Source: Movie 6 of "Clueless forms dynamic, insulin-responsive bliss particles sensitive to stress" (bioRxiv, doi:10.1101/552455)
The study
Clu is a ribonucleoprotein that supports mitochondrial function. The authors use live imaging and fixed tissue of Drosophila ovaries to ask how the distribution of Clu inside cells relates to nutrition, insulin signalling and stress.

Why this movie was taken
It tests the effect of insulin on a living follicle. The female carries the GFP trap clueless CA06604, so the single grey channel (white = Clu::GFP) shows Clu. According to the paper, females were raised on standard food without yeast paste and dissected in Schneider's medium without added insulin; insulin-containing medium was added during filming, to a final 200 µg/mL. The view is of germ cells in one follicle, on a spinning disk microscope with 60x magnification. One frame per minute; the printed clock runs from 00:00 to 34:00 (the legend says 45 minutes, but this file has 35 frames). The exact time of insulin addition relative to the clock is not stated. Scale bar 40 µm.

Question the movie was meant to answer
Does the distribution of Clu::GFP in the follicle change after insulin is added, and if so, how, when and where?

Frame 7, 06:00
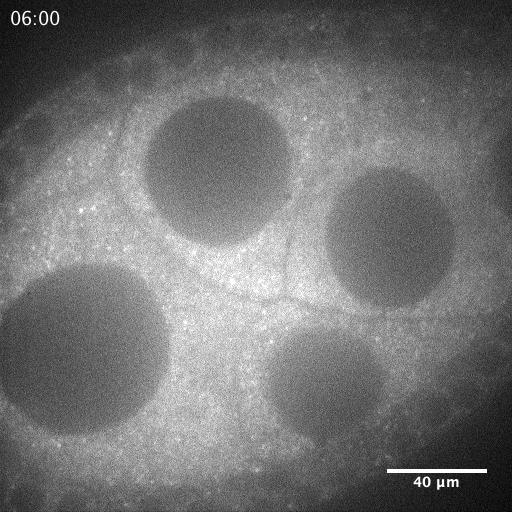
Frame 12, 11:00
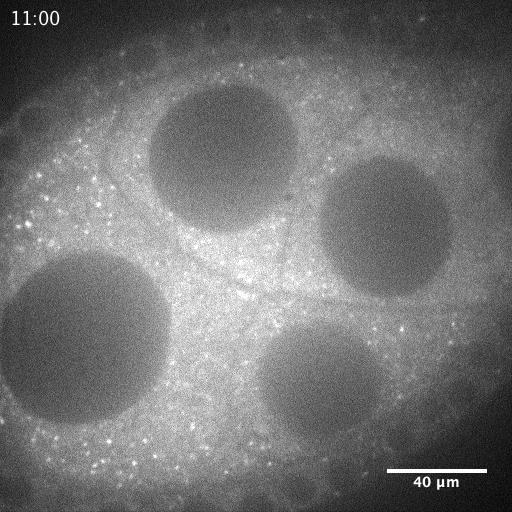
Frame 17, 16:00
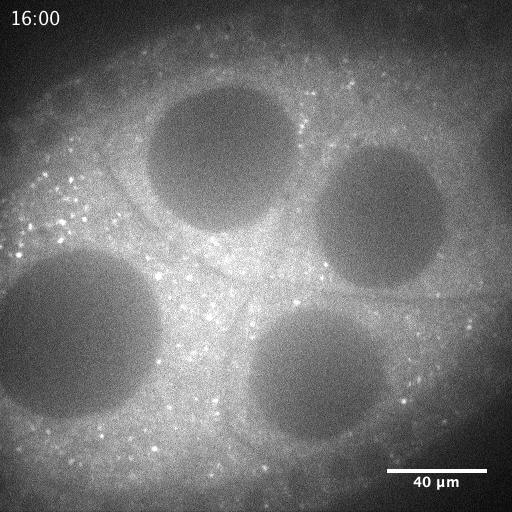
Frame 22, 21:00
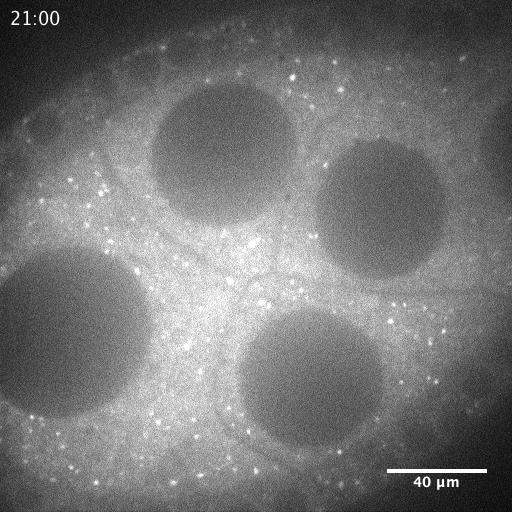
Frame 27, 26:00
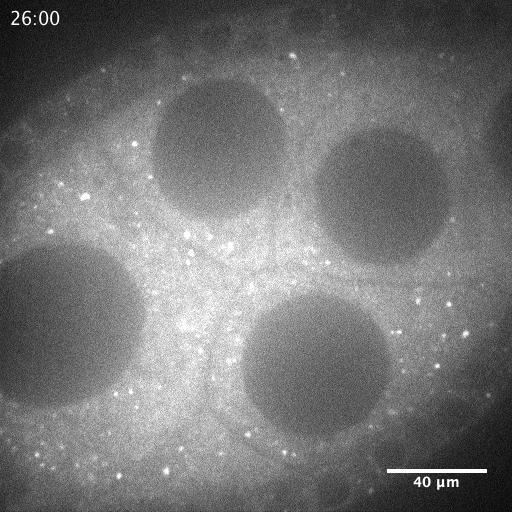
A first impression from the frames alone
A subset of Clu particles may be docked at the nuclear edge rather than moving freely. The earlier notes treated all particles as reshuffled every minute. In the close-ups, a bright particle or clump recurs against the upper inner rim of the largest nucleus in most frames from 13:00 to 23:00, shifting gradually as that nucleus drifts. A second recurs on the lower inner rim at 17:00, 18:00 and 19:00 in almost the same place. If each is one structure, nurse cells hold two Clu populations: mobile cytoplasmic particles and slow perinuclear ones. Nurse cells are known to carry RNA-protein nuage and many mitochondria around the nucleus, so tethering there is plausible, but identity across frames is inferred.

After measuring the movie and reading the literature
Clu particles linger everywhere, not specially at nuclei
Some Clu particles do linger beside a nurse cell nucleus for several minutes, but in the three follicles measured particles lingered about as long elsewhere in the cytoplasm, so these movies give no sign of a special docked population at the nuclear edge.

What cannot be tested comes first: these movies have one focal plane, one follicle per condition and no envelope, nuage or mitochondrial marker, so a tether itself cannot be seen. What can be tested is whether particles stay longer at the nuclear edge.

The recurrence noticed by the first reader is partly there. A bright spot lies in the named sector of the largest nucleus in 9 of 11 frames. Raw crops show it is not one structure throughout. From frame 19 to 24 a plausible single particle can be followed, but it slides roughly 7 micrometres along the nucleus and disappears. The lower spot moves outward from 8 to 15 pixels in three frames. Neither behaves like something fixed to the envelope.

I followed positions relative to four nuclei and subtracted chance matches. After one minute the excess is 0.110 at the rim and 0.126 farther out; after three minutes 0.043 and 0.044. Adding one artificial fixed spot per nucleus would have given 0.224 and 0.167, so the test can see docking. Long tracks exceed a shuffled control at every distance: slow particles exist, but everywhere. Rim and off-rim sectors are equally often persistently filled.

Movie 1, at about one frame per second, agrees. Rim persistence is 0.093 against 0.124 after 58 frames and 0.014 against 0.070 after 115, whereas one artificial fixed spot per nucleus gives 0.265 and 0.212. Colcemide arrest in Movie 4 is detected and is not strongest at the rim.

Some numbers point the other way. The rim exceeds the outer cytoplasm in 4 of 13 nuclei, though not in the nucleus the claim names. In Movie 6 the five-minute rim value is higher (0.062 against 0.014), but four- and eight-minute values are lower. Long tracks are most frequent at the rim, 1.3% against 0.5-0.9%. A zone 7-12 pixels out is denser in Movies 1 and 4 and has higher persistence in 5 of 9 of their nuclei, one by a negligible margin, but not in Movie 6.

The paper already says most particles are fairly stationary or drift with streaming, and shows no analysis by nuclear distance. In nurse cells, P-bodies on ER exit sites are less mobile, and Clu lies near the envelope in larval muscle; neither is evidence for docking here.

My reading, inferred, is that ordinary slow particles sometimes lie beside a nucleus. A tether holding well under one particle per nucleus is not excluded.

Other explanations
1. Refilling of the same rim sector by different particles. For: frames 14-17 change number and shape; off-rim sectors reach the same occupancy; one-minute matches are only modestly above chance, 0.28 against 0.17. Against: frames 19-24 form a smooth path. Part of the best explanation; as the whole cause of the upper series, about 35%.
2. A rare genuine tether, well below one particle per nucleus. For: some Movie 1 rim traces last most of 200 frames while wandering; one 7-frame rim track on nucleus B; 4 of 13 nuclei higher at the rim. Against: rim persistence near zero at 115 frames and negative at 8 min; the named candidate slides about 7 um; the named nucleus shows no excess. About 6%.
3. Particles slowed in a zone about 3-5 um out (7-12 px), for example by crowded organelles. For: density highest there in Movie 1 (31.4 v 26-27 per 10,000 px) and Movie 4 (20.8 v 14-16); persistence above 12-30 px in 2 of 4 Movie 1 nuclei (0.218 v 0.109, 0.176 v 0.077) and 3 of 5 Movie 4 nuclei, one of these only 0.297 v 0.292; pooled, 0.161+-0.025 v 0.077-0.124 at 58 frames. Against: lower in the other 2 of 4 and 2 of 5 nuclei; absent in Movie 6. About 10%, a weak lead.
4. Edge artefact of the spot filter or fixed camera pattern. Against: visible in raw crops, none inside nuclei, spots move. Under 3%.

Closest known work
Nearest: source preprint 10.1101/552455 (opened): same tissue and reporter, already describes moving and fairly stationary Clu particles; does not sort them by distance to the nucleus. Left as new: only the negative measurement that residence does not depend on nuclear distance.
PMC11772875 (EMBO Rep 2024, passages read): P-bodies in nurse cells on ER exit sites are larger and less mobile than cytoplasmic ones. Two mobility classes tied to a membrane, but a different particle and not the nuclear rim.
PMC4434815 (Biol Open 2015, passages read): part of Clu lies by the nuclear envelope/perinuclear ER in larval muscle, no dynamics; different cell type.
PMC12136168 (J Cell Sci 2025, passages read): Clu particle assembly in nurse cells; no text match for nuage, tracking or perinuclear Clu.
PMC4457034 (keyword search): no match for nuage or perinuclear.
PMC3002268, PMC10412688 (abstracts only): nuage in nurse cells; not about Clu.

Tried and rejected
A first null using a surrounding ring made rim persistence look raised; rejected because half of that ring is empty nucleus near the edge, and replaced with same-distance offsets. Nucleus fitting failed twice and was repaired before any result was used. Raw density in the innermost shell is not used, since it includes nuclear area. Rigid docking of the named particle was rejected because it slides. Bright-only spots (>25) gave higher rim values at 1 min (0.212+-0.055 against 0.143-0.155 beyond 12 px) and 5 min (0.079+-0.041 against -0.018 to 0.018), but not at 3 min (0.019) or 8 min (-0.017).

